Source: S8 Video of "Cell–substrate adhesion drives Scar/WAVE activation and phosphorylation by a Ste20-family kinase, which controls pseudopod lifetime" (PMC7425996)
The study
The Scar/WAVE complex activates Arp2/3 and so drives actin protrusions at the edge of migrating cells. The authors ask what phosphorylation of Scar/WAVE does, using Dictyostelium amoebae and mammalian cells.

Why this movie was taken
To test Scar mutants without help from normal Scar or the related protein WASP. The Dictyostelium cells lack WASP, and their own Scar is made only with doxycycline, which was withdrawn 48 h before experiments. They carry unmutated Scar (WT, left), Scar with eight serines changed to alanine so they cannot be phosphorylated (S8A, middle), or to aspartate to mimic phosphorylation (S8D, right). The three fields sit side by side without drawn borders. Green is, according to the matching figure, HSPC300-EGFP, a subunit marking the Scar complex. Cells are under agarose in a folate (attractant) gradient; AiryScan confocal, 1 frame per 2 s, clock 00:00 to 02:58 (min:s). The scale bar length is not stated for the movie.

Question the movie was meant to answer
Where is the Scar complex in cells with each form of Scar, how does that change over time, and how do the cells' shape and movement compare?

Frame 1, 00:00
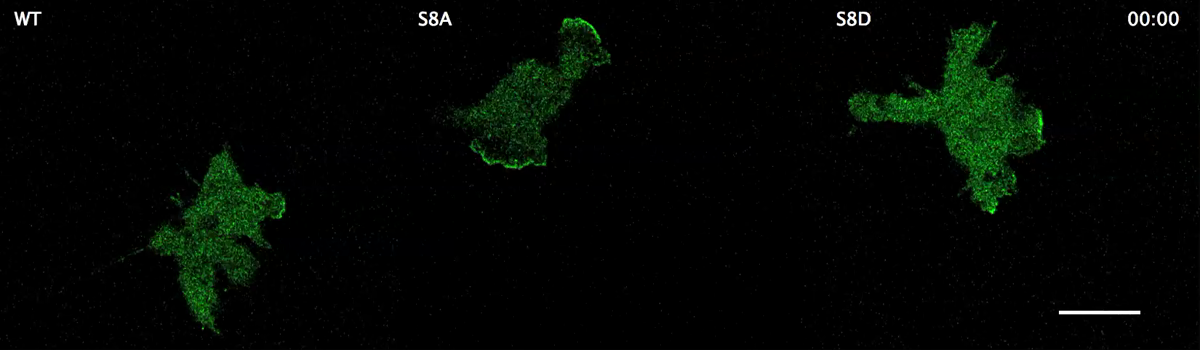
These Dictyostelium amoebae crawl by pushing out pseudopods, and here the Scar complex is their only expected route to Arp2/3-driven protrusion, since WASP is absent and native Scar has been shut off. From other work, the five-subunit complex sits autoinhibited in the cytosol until active Rac recruits and opens it at the membrane; Arp2/3 then nucleates branched actin that pushes the edge out. HSPC300-EGFP reports where the complex is, not directly whether it is active. The comparison asks whether phosphorylation of eight serines changes how readily Scar patches form, how long they last and what protrusions they drive.

At this moment all three cells hold some complex at the edge, so neither mutation abolishes recruitment. The WT cell keeps most of it in the cytosol, with one small patch capping a blunt lobe among several tapered, unlabelled projections. The S8A cell carries long, nearly continuous bands along two broad fronts at opposite ends. Its cytosol looks dimmer, which could mean that more complex has moved to the membrane but could equally reflect expression or focal plane. The S8D cell is many-armed, with a short patch on one blunt lobe and a smaller one at another tip. Two S8A fronts may be competing, but one cell per genotype at one instant cannot show patch lifetime or speed.

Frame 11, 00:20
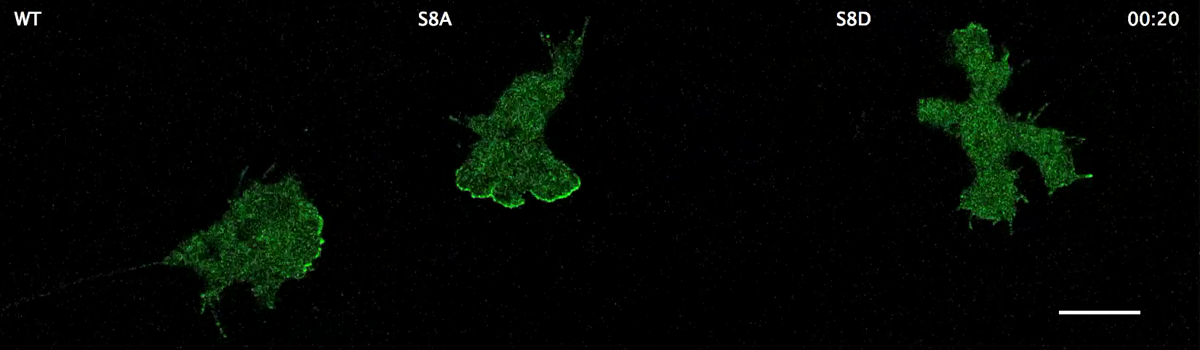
The WT and S8A cells each settle on one dominant front, whereas the S8D cell does not. In S8A, the complex leaves the upper front by about 00:06, and that end then thins into a tail with fine, probably retraction, fibres. The whole cell brightens in that same step, probably a focal shift, but the tail's later retraction supports a real loss. The opposite band persists throughout as its front spreads into a scalloped fan, so the suspected competition has resolved, perhaps through limited complex or membrane tension.

The WT cell loses its first patch within about 6 s. A second patch caps its lower lobe at 00:06–00:08, but breaks into spots by 00:10 and is gone by 00:12, leaving thin spikes. From 00:16 the cell recruits complex along a new front as the cleft between its lobes fills, giving a broad labelled edge opposite a tapered rear by 00:20. Its small patch at the start was therefore a passing state, not a limit of unmutated Scar.

The S8D patch advances with its lobe, shifts along the tip and fades by about 00:14–00:16, so recruitment works here but is not sustained. The lobe is left as a narrow arm carrying a thin, bright-tipped spike, while the long arm on the other side shortens.

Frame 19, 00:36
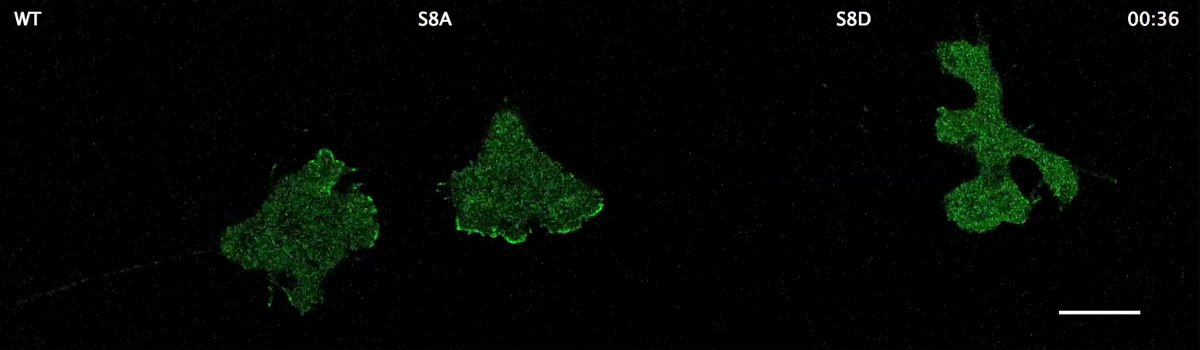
The WT and S8A cells both keep crawling, but they organise their fronts differently: WT recruits the complex in short-lived patches, while S8A maintains it along one front. In WT, the band condenses into a bright arc by 00:22. A second patch appears on the neighbouring shoulder by about 00:26–00:28, and a cleft then separates two lobes, each with patchy label by 00:36. This front splitting is probably local Scar patches starting and fading independently, as the rear advances along a trailing fibre.

The S8A band is patchy but never lost. Its fan advances and widens while the tail is drawn in, leaving a compact triangular cell, consistent with sustained Arp2/3 activation and rear contraction.

S8D forms no lasting bright patch, yet its lower lobe broadens and rounds over many frames. That steady growth favours recruitment too weak to see over a single bleb, because Dictyostelium blebs expand abruptly (PMC7007555), though pressure may still contribute. The neighbouring arm draws back from its bright-tipped spike, which stays in place as a fibre, so that bright tip probably does not mark a growing front.

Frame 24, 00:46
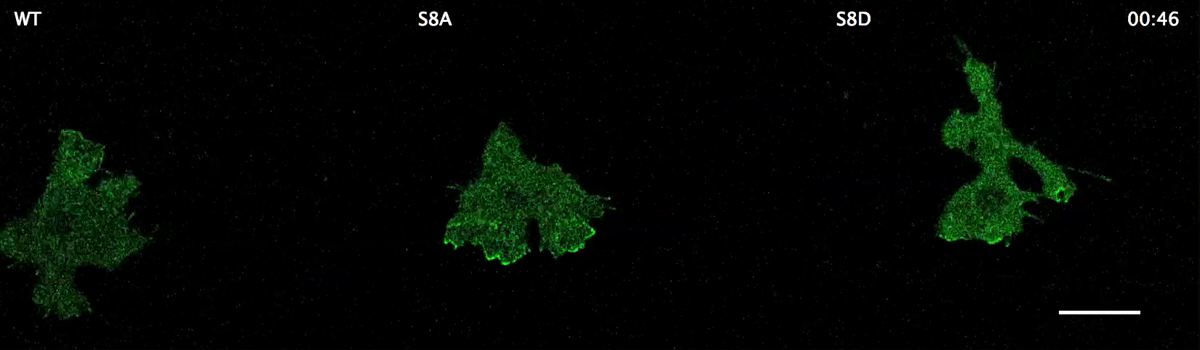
All three cells now reorganise their protrusions, and they differ in how long each keeps the complex at the edge. The WT cell loses the patch on its side shoulder by about 00:40, and that shoulder becomes angular and spiky. Its upper lobe keeps a thin rim of complex while extending, then dims by 00:44–00:46, leaving a cross-shaped cell with little edge label. The cell's sideways jump after 00:40 carries its trailing fibre along, so it is probably the field being moved, not migration.

In S8A, a notch already present in the scalloped fan deepens into a cleft from about 00:38, while both flanking lobes stay lined with complex. Persistent recruitment therefore does not prevent front splitting; probably Scar is lost locally at the cleft while its neighbours keep pushing. The fan's outer corner on one side does lose its label by 00:42–00:44 and turns spiky.

S8D regains short patches along its flattening lower lobe, so recruitment is intermittent there, not absent. Its upper arm abruptly thins by 00:46, leaving a fibre, consistent with retraction. The bright side-arm tip could be recruitment or folded membrane.

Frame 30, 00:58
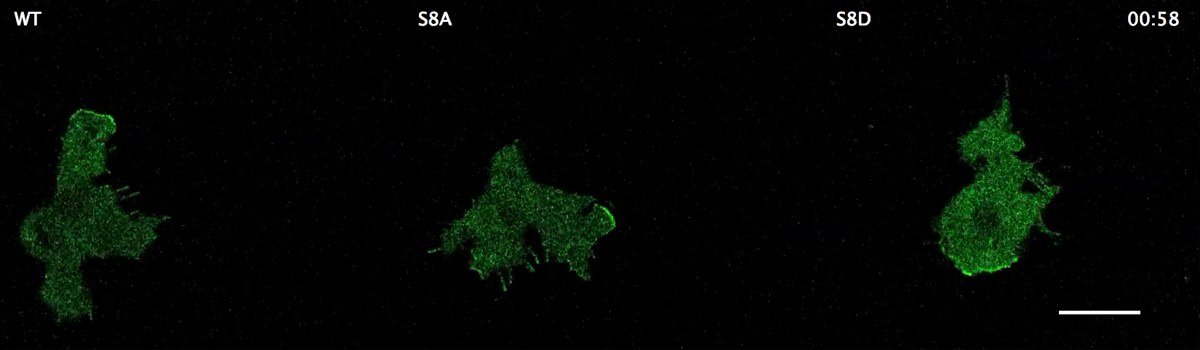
All three cells redistribute the complex, and the contrast between genotypes weakens. The S8A cell loses most of its long-lived front band between about 00:50 and 00:54, and the fan's former leading margin becomes ragged and drawn out into fine, probably retraction, fibres. The whole cell dims in the same frames, probably a focal shift, but its interior is recovering by 00:58 while the old margin stays bare, so the loss looks real. Label survives at one corner of a lobe that was outlined at 00:50; from 00:52 it forms an arc there, bright on a rounded lobe by 00:58. Unphosphorylatable Scar can therefore still leave the membrane, so other controls, perhaps loss of active Rac or rising membrane tension, can probably end a patch.

In WT, the upper lobe regains a rim, which strengthens into a cap by 00:56–00:58 as the lobe lengthens, so the same protrusion is re-activated after its pause.

The S8D cell consolidates: its upper arm shortens, its side arm draws in toward the body, and the lower lobe swells. A shoulder patch at 00:50 is gone by 00:52, but the lower edge carries a broad band by 00:58. Phosphomimetic Scar can thus support an extended front; whether it lasts is not yet clear.

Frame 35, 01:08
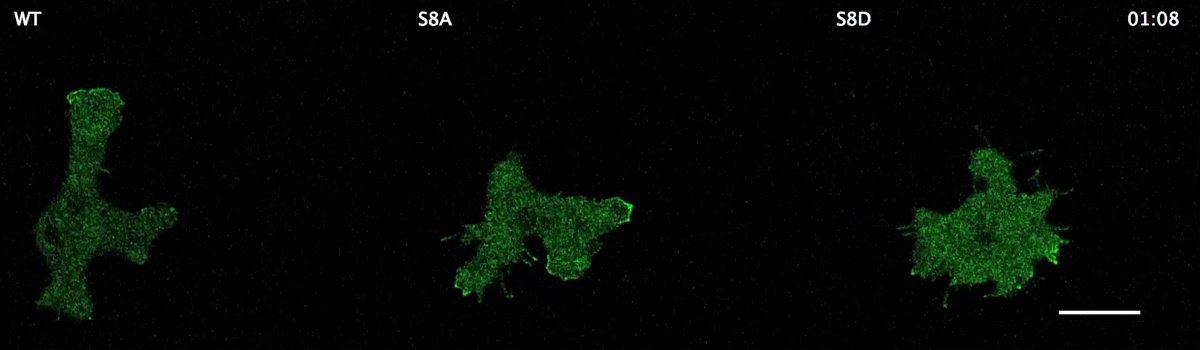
The S8D cell answers the open question: its broad front does not last. The lower band breaks into two patches by 01:00, sits on two small tips at 01:02 and is largely gone by 01:04, leaving a ragged edge. Short patches then appear on the lower flank nearby, ending in a bright one at 01:08. Meanwhile the opposite flank spreads with little edge label, perhaps by pressure-driven expansion or recruitment too weak to see. The upper arm shortens, leaving fibres, so the cell becomes compact and many-pointed without a dominant direction.

The WT cell holds its rim of complex throughout as the upper lobe advances and its neck narrows, consistent with sustained Arp2/3-driven extension. Long persistence is therefore not unique to S8A.

S8A now runs several fronts: the flank patch persists on an extending tip, a second labels the far lower lobe from about 01:00 and weakens by 01:08, and a rim lines the lobe between them by 01:06. These probably pull the cell in different directions.

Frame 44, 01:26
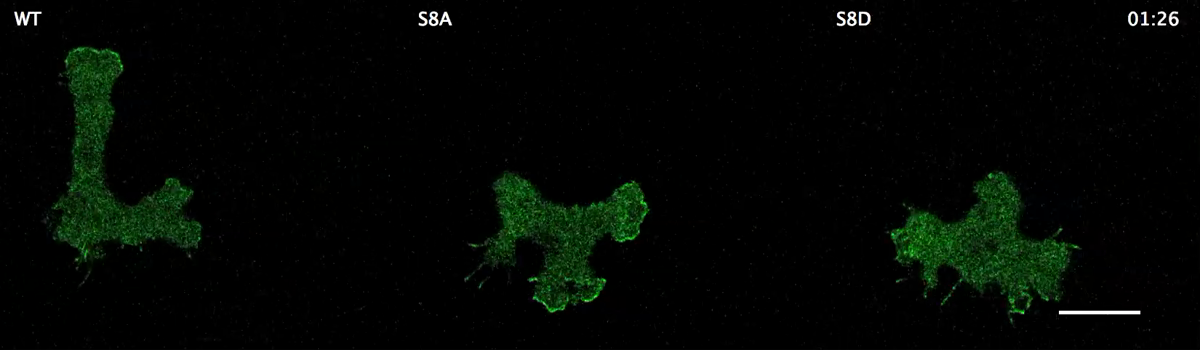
The S8A cell is now stretched between two competing fronts, which supports the earlier guess that its fronts pull in different directions. Its flank patch spreads into a rim around a swelling lobe. The lower lobe, weakly labelled at 01:12, regains a rim and flares into a patchy fan by 01:26, on a narrowing neck. The third, now largely unlabelled lobe shrinks to a stub with fibres, so protrusion persists where the complex stays and retraction occurs where it has gone.

The WT cell stays more polarised: its leading lobe advances steadily although its rim dims around 01:12, then broadens into two labelled bulges, perhaps an early split. The rear lobe is drawn in by 01:26, leaving fibres, probably through myosin-driven contraction. The side arm forks, with only brief tip label.

In S8D, the flank patch still outlines two small tips at 01:12 and has faded by about 01:14–01:16. A patchy edge forms on the opposite flank around 01:16–01:20, then fragments as that flank becomes ragged and narrows, another recruitment episode without a lasting front.

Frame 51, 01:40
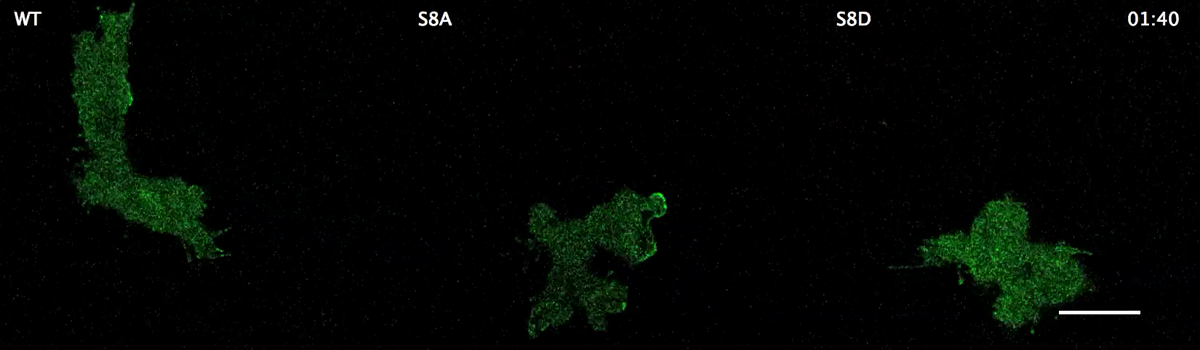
The S8A cell resolves its tug-of-war in favour of the flank front. The lower fan keeps a partial rim until about 01:32, then loses most of it by 01:34–01:36 and splits into lobes with only small labelled tips, while the flank keeps the complex. From about 01:34 that front becomes folded, and by 01:40 a bright band lines it between a capped knob and a lower corner. The opposite side draws in, so the cell shifts toward the labelled edge. Even in S8A, persistence is local to a front.

The WT cell completes its suspected split: a cleft separates the two bulges by 01:32, then one extends as a narrow, spiky tip while the other lags. Both bulges are still brightly rimmed at 01:32, but most of the rim is gone by 01:34–01:38, and a small flank patch appears at 01:40. The side arm's fork fills in and its end tapers.

S8D recruits complex around a small ring-shaped lower protrusion, perhaps a ruffle or cup, and briefly at a corner around 01:30–01:32. Both patches fade, yet the lower lobe and adjacent flank round out, again possibly by pressure or undetected recruitment. The opposite arm narrows, leaving a fibre.

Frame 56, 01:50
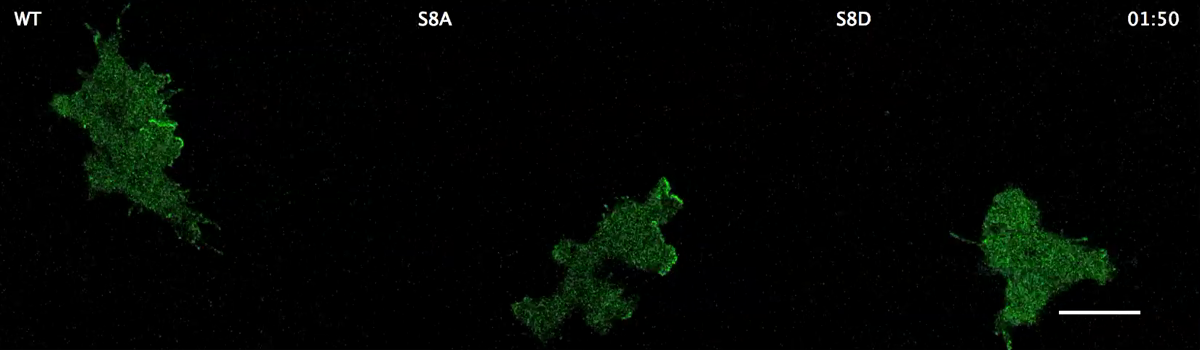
The WT cell abandons its old leading lobe and builds new fronts on its flanks, each with a short-lived Scar patch. The flank patch pushes out a bulge by 01:42, still capped at 01:44, but by 01:46 most of the cap is gone and the bulge turns ragged. A second patch then forms near the base of the side arm. Its rounded lobe closes much of the gap between arm and upper body by 01:48, and by 01:50 the label splits into a line where the lobe meets its neighbour and a small outer cap. On the opposite flank, a small labelled bulge at 01:46 becomes a short stub by 01:50. The old front tapers into fibres, consistent with retraction after losing the complex.

In S8A, the complex stays on both the knob and the lower corner throughout, and both advance with a cleft between them. The opposite lobe extends with weaker tip label, so the cell remains stretched.

S8D draws in one arm, leaving a fibre, while the opposite arm extends with only small tip spots. Its lower lobe gains a brief patch around 01:44–01:46, then narrows.

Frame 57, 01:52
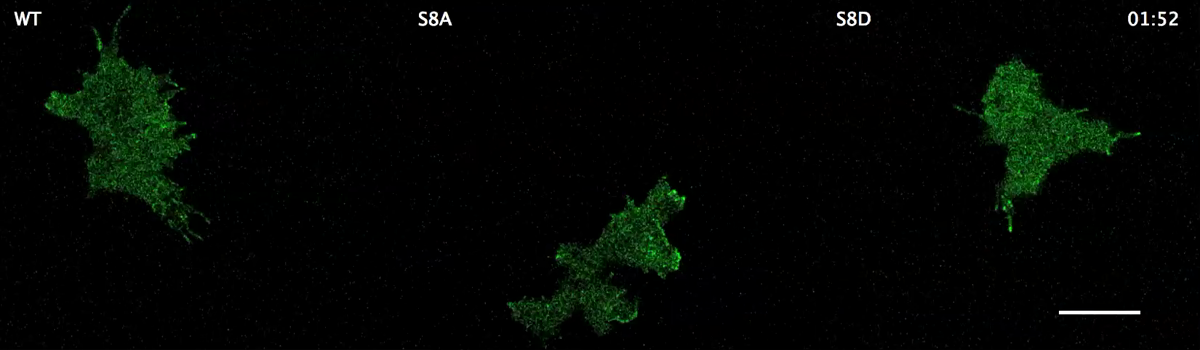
The WT cell loses both of its newest Scar patches: the line at the lobe junction and the outer cap at 01:50 are gone by 01:52. The flank they had pushed out is now an uneven, spiky edge with only small spots, again the short lifetime seen in most WT patches. The side arm also frays into fibres, suggesting retraction.

The S8A cell dims at its knob, where the band breaks into spots, but the lower corner keeps its patch. The two labelled tips still stand apart, so that front is weakening without collapsing.

The S8D cell's large jump carries its anchored fibres along, so the field was probably moved; this is not migration. Its lower lobe ends in spot-bearing fibres, some previously outside the field. A thin, bright-tipped spike now projects past the former arm end, so it is not simply a fibre left by retraction of that tip. It may be a filopodium, and its bright tip does not establish active Scar there. No broad Scar front forms.

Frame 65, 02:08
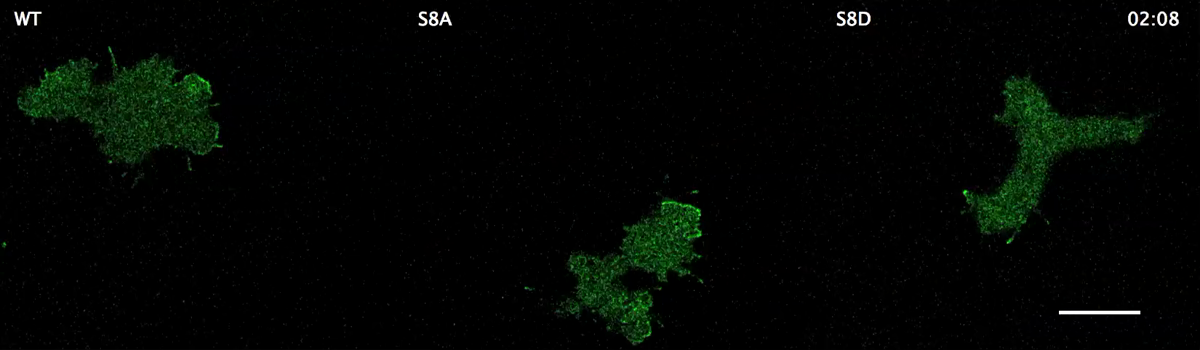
The WT cell re-polarises along a new axis by recruiting the complex at opposite ends. A small cap on a flank spike at 01:54 becomes a rounded lobe by 01:58. By 02:02 a band lines much of that flank, filling gaps between its spikes. It fades at 02:04, returns by 02:06, and then condenses into a cap on one bulge by 02:08, with a smaller labelled edge beside it. The opposite stub gains patchy label around 01:58–02:02 and lengthens, while the frayed side arm is drawn in. Retraction there is now clear.

The S8A cell replaces its weakening front: knob and lower corner fray into fibres, while an arc forms in the cleft between them by 01:58 and strengthens into a bright band on an advancing lobe. Its long-lived front is thus probably renewed by new patches, not one fixed patch. At the other end, one unlabelled arm retracts as its neighbour regains label.

The S8D cell extends and bends its lower lobe with tip spots and a brief patch at 02:02, while its body narrows into a Y. Protrusion continues without a sustained visible Scar front.

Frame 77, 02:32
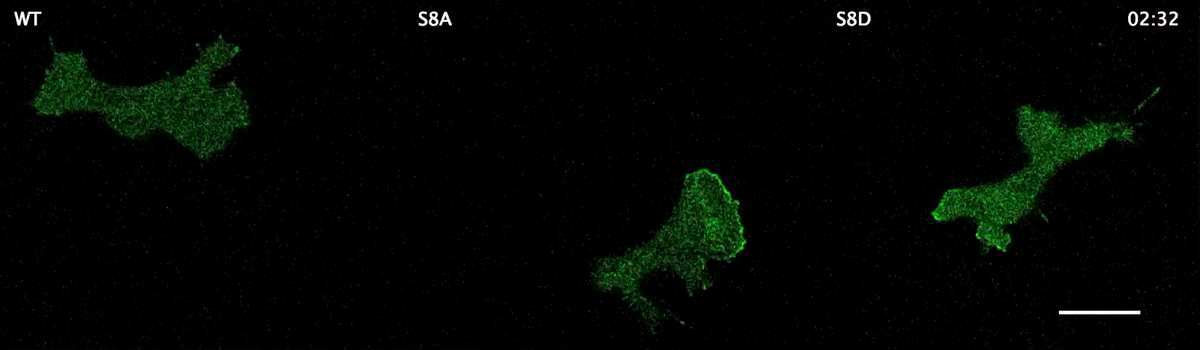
The S8A cell nearly loses its front, then rebuilds it, which supports the idea that renewal by new patches underlies its persistence. The band slides onto the lobe's flank by 02:16 and is largely gone at 02:20, leaving a ragged edge. The interior brightens meanwhile, so a focal shift may exaggerate the loss. Short patches return at 02:24 and join into a continuous rim on a broad, smooth fan by 02:32. The opposite arm gains a bright outline around 02:12–02:16, perhaps a ruffle, then loses it and thins into fibres, so the cell becomes polarised toward one front again.

The WT cell drives one narrow pseudopod from its flank: its cap dims around 02:16, then stays on the extending tip until 02:28. By 02:32 little label remains and the tip is spiky. The rear lobe's brief label also fades.

The S8D lower lobe carries small edge spots at 02:10–02:14, then looks rounder without a visible band as the whole cell brightens, so part of that change may be focal. It gains tip patches from 02:24 and splits into two labelled lobes. These are small fronts, not yet lasting ones. The side arm tapers behind a fibre, consistent with retraction.

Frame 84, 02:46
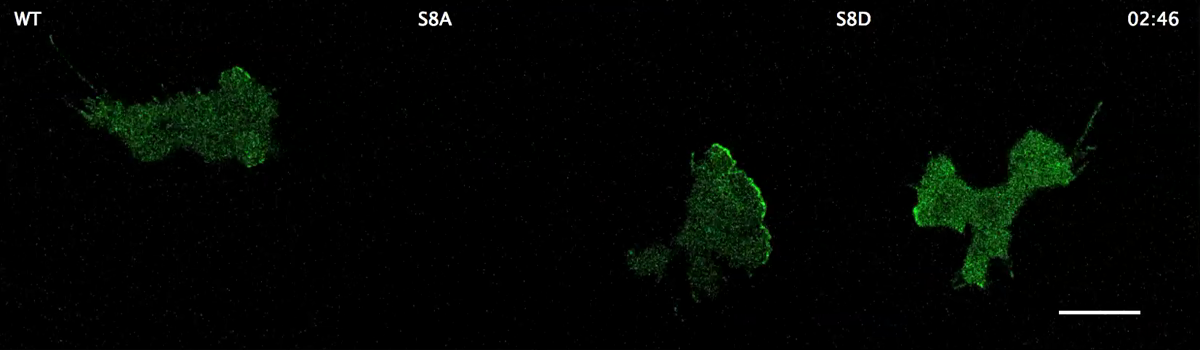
The S8A cell now crawls with a single front and rear. The rebuilt Scar band persists along the whole fan edge as it advances, becoming scalloped and patchier by 02:46, while the opposite arm shrinks to a dim stub on a thin neck. This fits sustained Arp2/3 activation in front, with retraction probably myosin-driven behind. The interior dims while the band stays bright, probably because the focal plane shifts, which may exaggerate how faint the rear looks.

The WT cell draws in its narrow, now unlabelled pseudopod by about 02:40, then starts new fronts nearby. Complex gathers on a lower bulge at 02:42–02:44 and fades, while a small lobe at the upper shoulder gains a cap by 02:46. The rear lobe tapers into fibres, so the cell shifts toward these fronts despite their brief patches.

The S8D lobes do not become lasting fronts. An arc spreads around one lobe at 02:36 but breaks up by 02:40, when the other lobe's tip patch has also faded; short patches then reappear at different corners of the first. The side arm retracts into fibres, leaving a three-lobed cell. Recruitment recurs, but each episode is brief.

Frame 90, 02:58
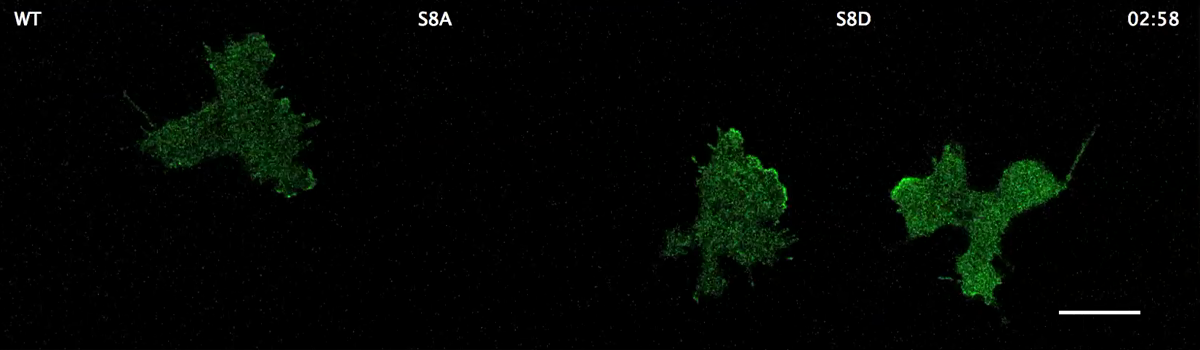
The S8A cell begins to lose its single front again, but piecemeal. The Scar complex leaves the lower part of the fan by about 02:50–02:52 and that margin draws into a spiky corner, whereas the upper band persists as a capped tip and a scalloped shoulder to 02:58. The whole cell brightens abruptly in the last frame, probably a focal change, so the band's weaker contrast there is not evidence of release. Local loss with survival elsewhere again supports a front made of separately maintained patches.

The WT cell's shoulder cap weakens by 02:50–02:52, yet the lobe keeps lengthening, and its tip regains a rim at 02:54–02:56. A short patch also lines the neighbouring flank at 02:54 and is largely gone by 02:58. The lower corner extends with small label at its tip, leaving a three-lobed cell with several brief patches.

In S8D, the corner patch fades by 02:50–02:52. A new one forms in a neighbouring notch at 02:54 and becomes a bright arc on a rounded lobe by 02:58, while the lower arm pushes out a narrow tip and then broadens with small patches. Phosphomimetic Scar is still recruited at the end, but the movie stops before this front's lifetime is known. One cell per genotype suggests longer-lived patches in S8A, without establishing it.

